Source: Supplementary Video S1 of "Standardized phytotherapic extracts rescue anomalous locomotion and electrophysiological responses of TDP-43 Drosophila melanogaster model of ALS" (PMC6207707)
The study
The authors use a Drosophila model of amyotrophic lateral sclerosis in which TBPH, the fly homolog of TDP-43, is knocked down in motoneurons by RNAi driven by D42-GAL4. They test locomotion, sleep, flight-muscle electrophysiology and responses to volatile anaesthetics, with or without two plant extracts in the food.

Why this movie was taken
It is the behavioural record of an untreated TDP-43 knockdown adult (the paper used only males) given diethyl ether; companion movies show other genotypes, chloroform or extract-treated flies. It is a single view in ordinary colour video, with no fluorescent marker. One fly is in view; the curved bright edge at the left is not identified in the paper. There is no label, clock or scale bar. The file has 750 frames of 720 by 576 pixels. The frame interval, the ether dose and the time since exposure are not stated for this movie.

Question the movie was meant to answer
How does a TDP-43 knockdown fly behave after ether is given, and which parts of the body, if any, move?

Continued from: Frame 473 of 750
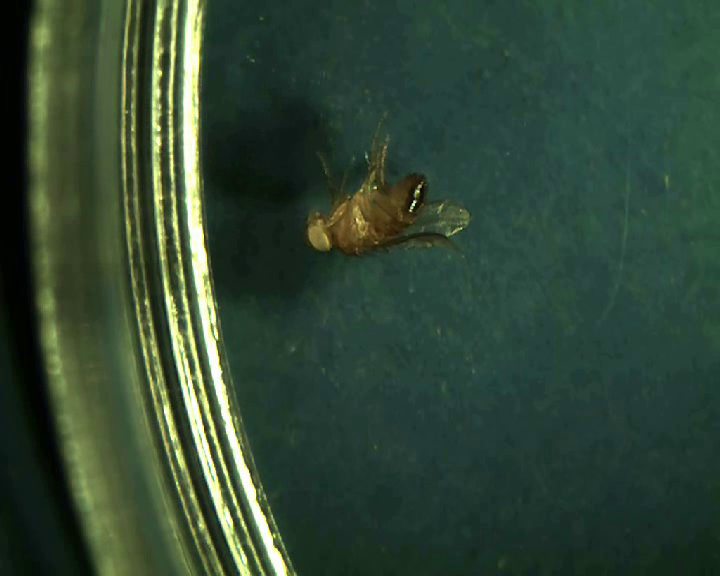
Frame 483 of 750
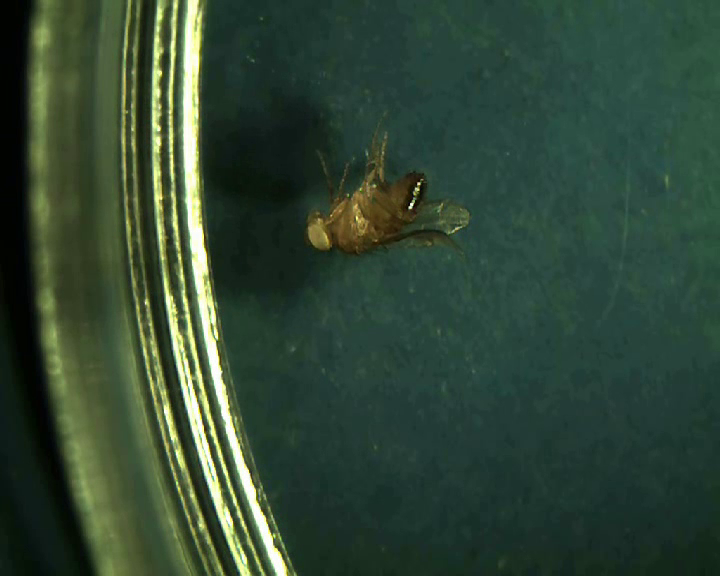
The fly finishes settling after the second discharge, with no new burst. Abdomen, thorax, head and wings all ease further toward the side the legs point to, along with the ends of the middle and hind legs, and by frame 483 the body is nearly back where it lay before the discharge. This smooth, one-way movement repeats the course seen after the first jerk and fits elastic recoil of joints, cuticle and wings, with no need for sustained motoneuron firing.

The second foreleg now stands out as a long, straight limb beside its partner. Its position has changed little, so returning image detail explains this better than extension. The foremost foreleg keeps its new headward angle, so the swing just before was more than a flick; weak muscle tone or passive stiffness could be holding it. Motor output again looks brief and intermittent under ether, without righting.

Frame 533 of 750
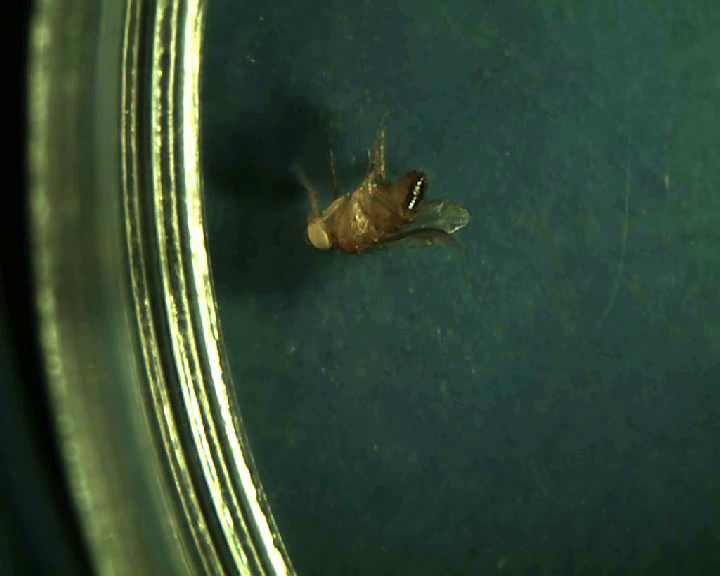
The fly ends another quiet stretch with a fast swing of a single foreleg, the largest leg movement so far. Up to frame 529 the foreleg nearer the middle legs keeps its tailward lean, while its foremost partner creeps back tailward from the headward angle it took after the second discharge. By frame 531 the nearer leg is only a blur around its base, and by 533 it has swept past its partner and its outer part rises beside the head, still blurred. The partner barely moves during the swing.

The head, wings and abdomen stay almost still, so this leg is turning at its own joints, not riding on a body roll. A long hold followed by a swing lasting about four frames points to a discharge of prothoracic motoneurons on one side. In other flies, large fast motoneurons drive such ballistic leg movements and small slow ones drive posture (PMC7347388), so fast units may have been recruited here. The middle and hind legs hardly change. TBPH-depleted foreleg motor units thus apparently still drive large movements under ether. No push or stepping accompanies this one, so coordinated righting still seems suppressed.

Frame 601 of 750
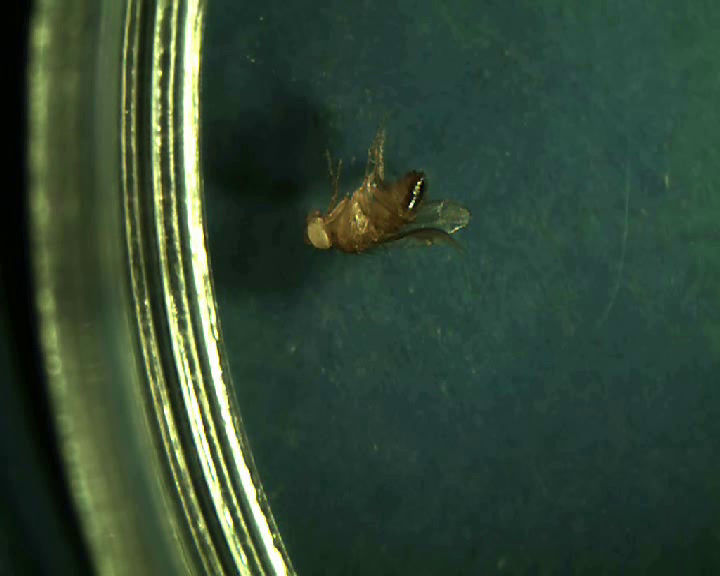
The fly's large foreleg swing turns out to be a passing movement. The swung leg, the one nearer the middle legs, comes partway back by frame 535, beats headward again around 543–545, and then returns slowly for more than fifty frames. The foremost foreleg leans headward to meet it between about frames 535 and 549, so the two line up as one limb, and then drifts back as well. The nearer leg passes its partner on the way and, from about frame 575, reopens a V on its own tailward side.

Head, thorax, abdomen and wings hold almost still, so the legs are turning at their own joints. The second beat and the partner's lean fit continuing discharge of prothoracic motoneurons, now probably on both sides. The much slower return could be fading firing, joint elasticity or both, and it repeats the slow tailward return after this leg's earlier quick swing. The middle and hind legs change only marginally, so activity stays largely in one segment. The TBPH-depleted foreleg motor units can probably still act under ether for more than a single twitch, yet no push or righting follows.

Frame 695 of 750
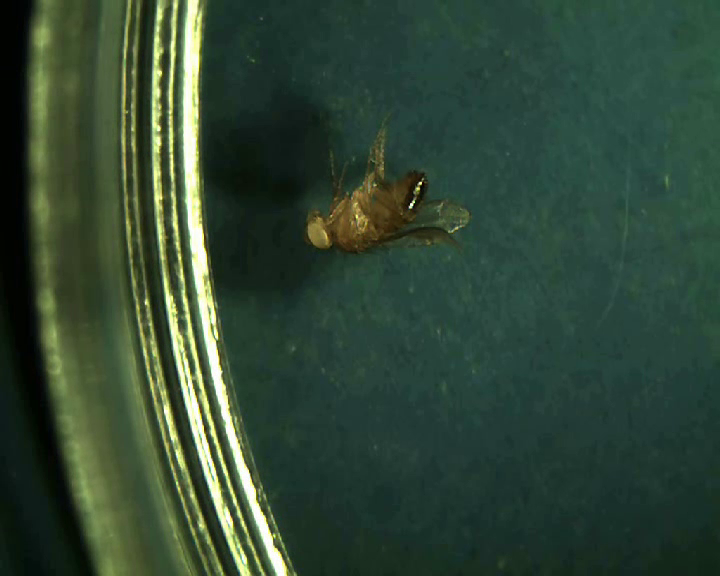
The fly's second foreleg completes the slow tailward return that followed its large swing, but his foremost foreleg makes one more movement. The second leg drifts only slightly further tailward, mostly in the first part of the interval. The foremost one edges headward from about frame 615, leans clearly headward near frame 647, and is back by about frame 687, so the V widens and then narrows again.

The head, thorax and wings hold almost still, so the legs are turning at their own joints. The second leg's one-way course fits fading prothoracic motoneuron output or elastic recoil. The foremost leg's movement away and back does not, and suggests weak renewed discharge on the other side, although image coding may make its steps look more abrupt than they were. Each foreleg thus seems able to move without the other. The middle and hind legs tilt marginally, and altered detail near their bases may be only image quality.

The large foreleg movement gives way to sparse, small output, the pattern after earlier discharges: TBPH-depleted motor output under ether looks episodic, and righting has not returned.

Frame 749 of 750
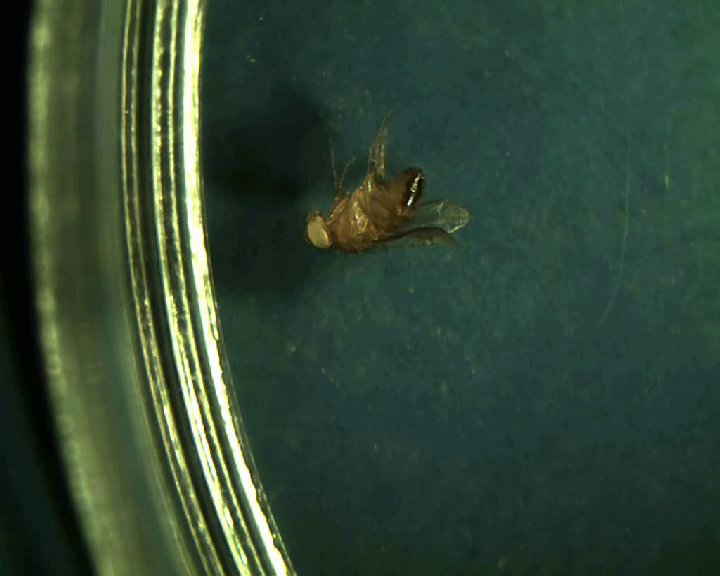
The fly ends the movie without another burst, still on his back or side, with a small movement of a hind leg and the abdomen. From about frame 715 the outer hind leg shifts tailward and blurs, stands apart by 739 and then closes up again. The abdomen starts to move at the same time: its dark tip eases toward the side the legs point to and slightly headward until about frame 743, and its highlight breaks up as the cuticle turns, while head, thorax and wings hold still. Shared timing suggests weak metathoracic and abdominal output, but the leg could also have pushed the abdomen, and a slow change in muscle tone remains possible.

The second foreleg now appears longer and bent tailward, yet a faint speck already lay where its tip is now, so better image detail probably explains most of this; any real opening of the V is small.

Across the movie, two whole-body jerks and several local leg movements separated by quiet show that he is alive and suggest that TBPH-depleted motoneurons still drive muscle episodically under ether. Organised righting never appears. Whether knockdown causes this residual activity needs the companion genotypes.

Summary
In flies, brain and thoracic circuits organise posture and leg movement, and motoneurons carry that output to muscle. Here the motoneurons lack normal TBPH levels, and ether has probably suppressed the circuits for righting. The frame interval is unknown, so times are frame numbers.

The male lies off his feet throughout, with legs extended and abdomen curled ventrally. The foreleg nearer the middle legs drifts tailward by frame 53, swings headward in one step at 95–97 and drifts back by about 150; hind and middle legs shift between 147 and 195. At frame 197 his whole body jerks by about a tenth of a body length, probably through near-synchronous firing in several thoracic segments. Recoil begins at once and is nearly over by 245. Small leg shifts follow, including one shared by several legs at 333–335. The foremost foreleg swings headward at 423–431 and returns by 443. A second whole-body discharge, a third to a half as large, comes at 457–461, with recoil through 483. The foremost foreleg swings again at 471–473. At 529–533 the nearer foreleg makes the largest swing and returns slowly until about 620; the foremost foreleg moves headward and back near 647–687. A hind leg and the abdomen shift after 715. Motor output thus looks episodic, without righting.

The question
After ether, this TDP-43 knockdown fly stays down but is not motionless. His legs move most: the forelegs repeatedly, usually one at a time (95–97, 423–443, 471–473, 529–687), the middle and hind legs less often (147–195, 457–461, after 715). Head, thorax, abdomen and wings are carried together in both jerks, the abdomen farthest. The abdomen also drifts slowly, perhaps passively. The wings make no movement of their own that I could identify. He never steps or rights himself.

The movie answers the descriptive question clearly for legs and body, partly for the abdomen. It cannot show whether knockdown causes the movements. In the companion ether recording of GAL4 control flies, legs also move, one of them in a slow extension over a hundred frames, but neither body jerks. That is two control flies of different eye pigmentation, so genetic background, dose and exposure time remain open.

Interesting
First, foreleg swings are fast outward and slow back: two to six frames headward, then about fifty or more frames for the return at 97, 473 and 533, and fewer after 429. Chloroform-treated knockdown flies are recorded in a companion movie, where a leg shows similar quick flicks and slower returns. Brief active drive followed by elastic return or fading tone would explain this. I am sure of the asymmetry, less of the cause. In other flies a leg settles to its passive posture about 350 ms after its motoneurons are silenced (PMC12324252), so with a known frame rate one could tell recoil from slowly fading tone. Leg-muscle recordings would settle it.

Second, output comes in bursts separated by quiet, sometimes in one limb and sometimes in several segments. In tbph-mutant larvae, motor nerves fire unpatterned bursts that lack coordination between segments (PMC5692131), and other leg-shaking fly mutants have repetitively firing motoneurons (PMC5358448). Either could apply here, or the fly may simply be entering or leaving anaesthesia. I am fairly sure of the pattern, unsure of the cause. Timed recordings at known dose in background-matched control and knockdown flies would test it.

Third, the two forelegs mostly swing separately, although the foremost leaned in shortly after the other's largest swing (535–549). Ether may weaken the coupling between left and right prothoracic circuits more than the motoneurons themselves. With few events, confidence is low. High-speed tracking of both forelegs at graded doses could show whether coupling fails before single-leg output does.

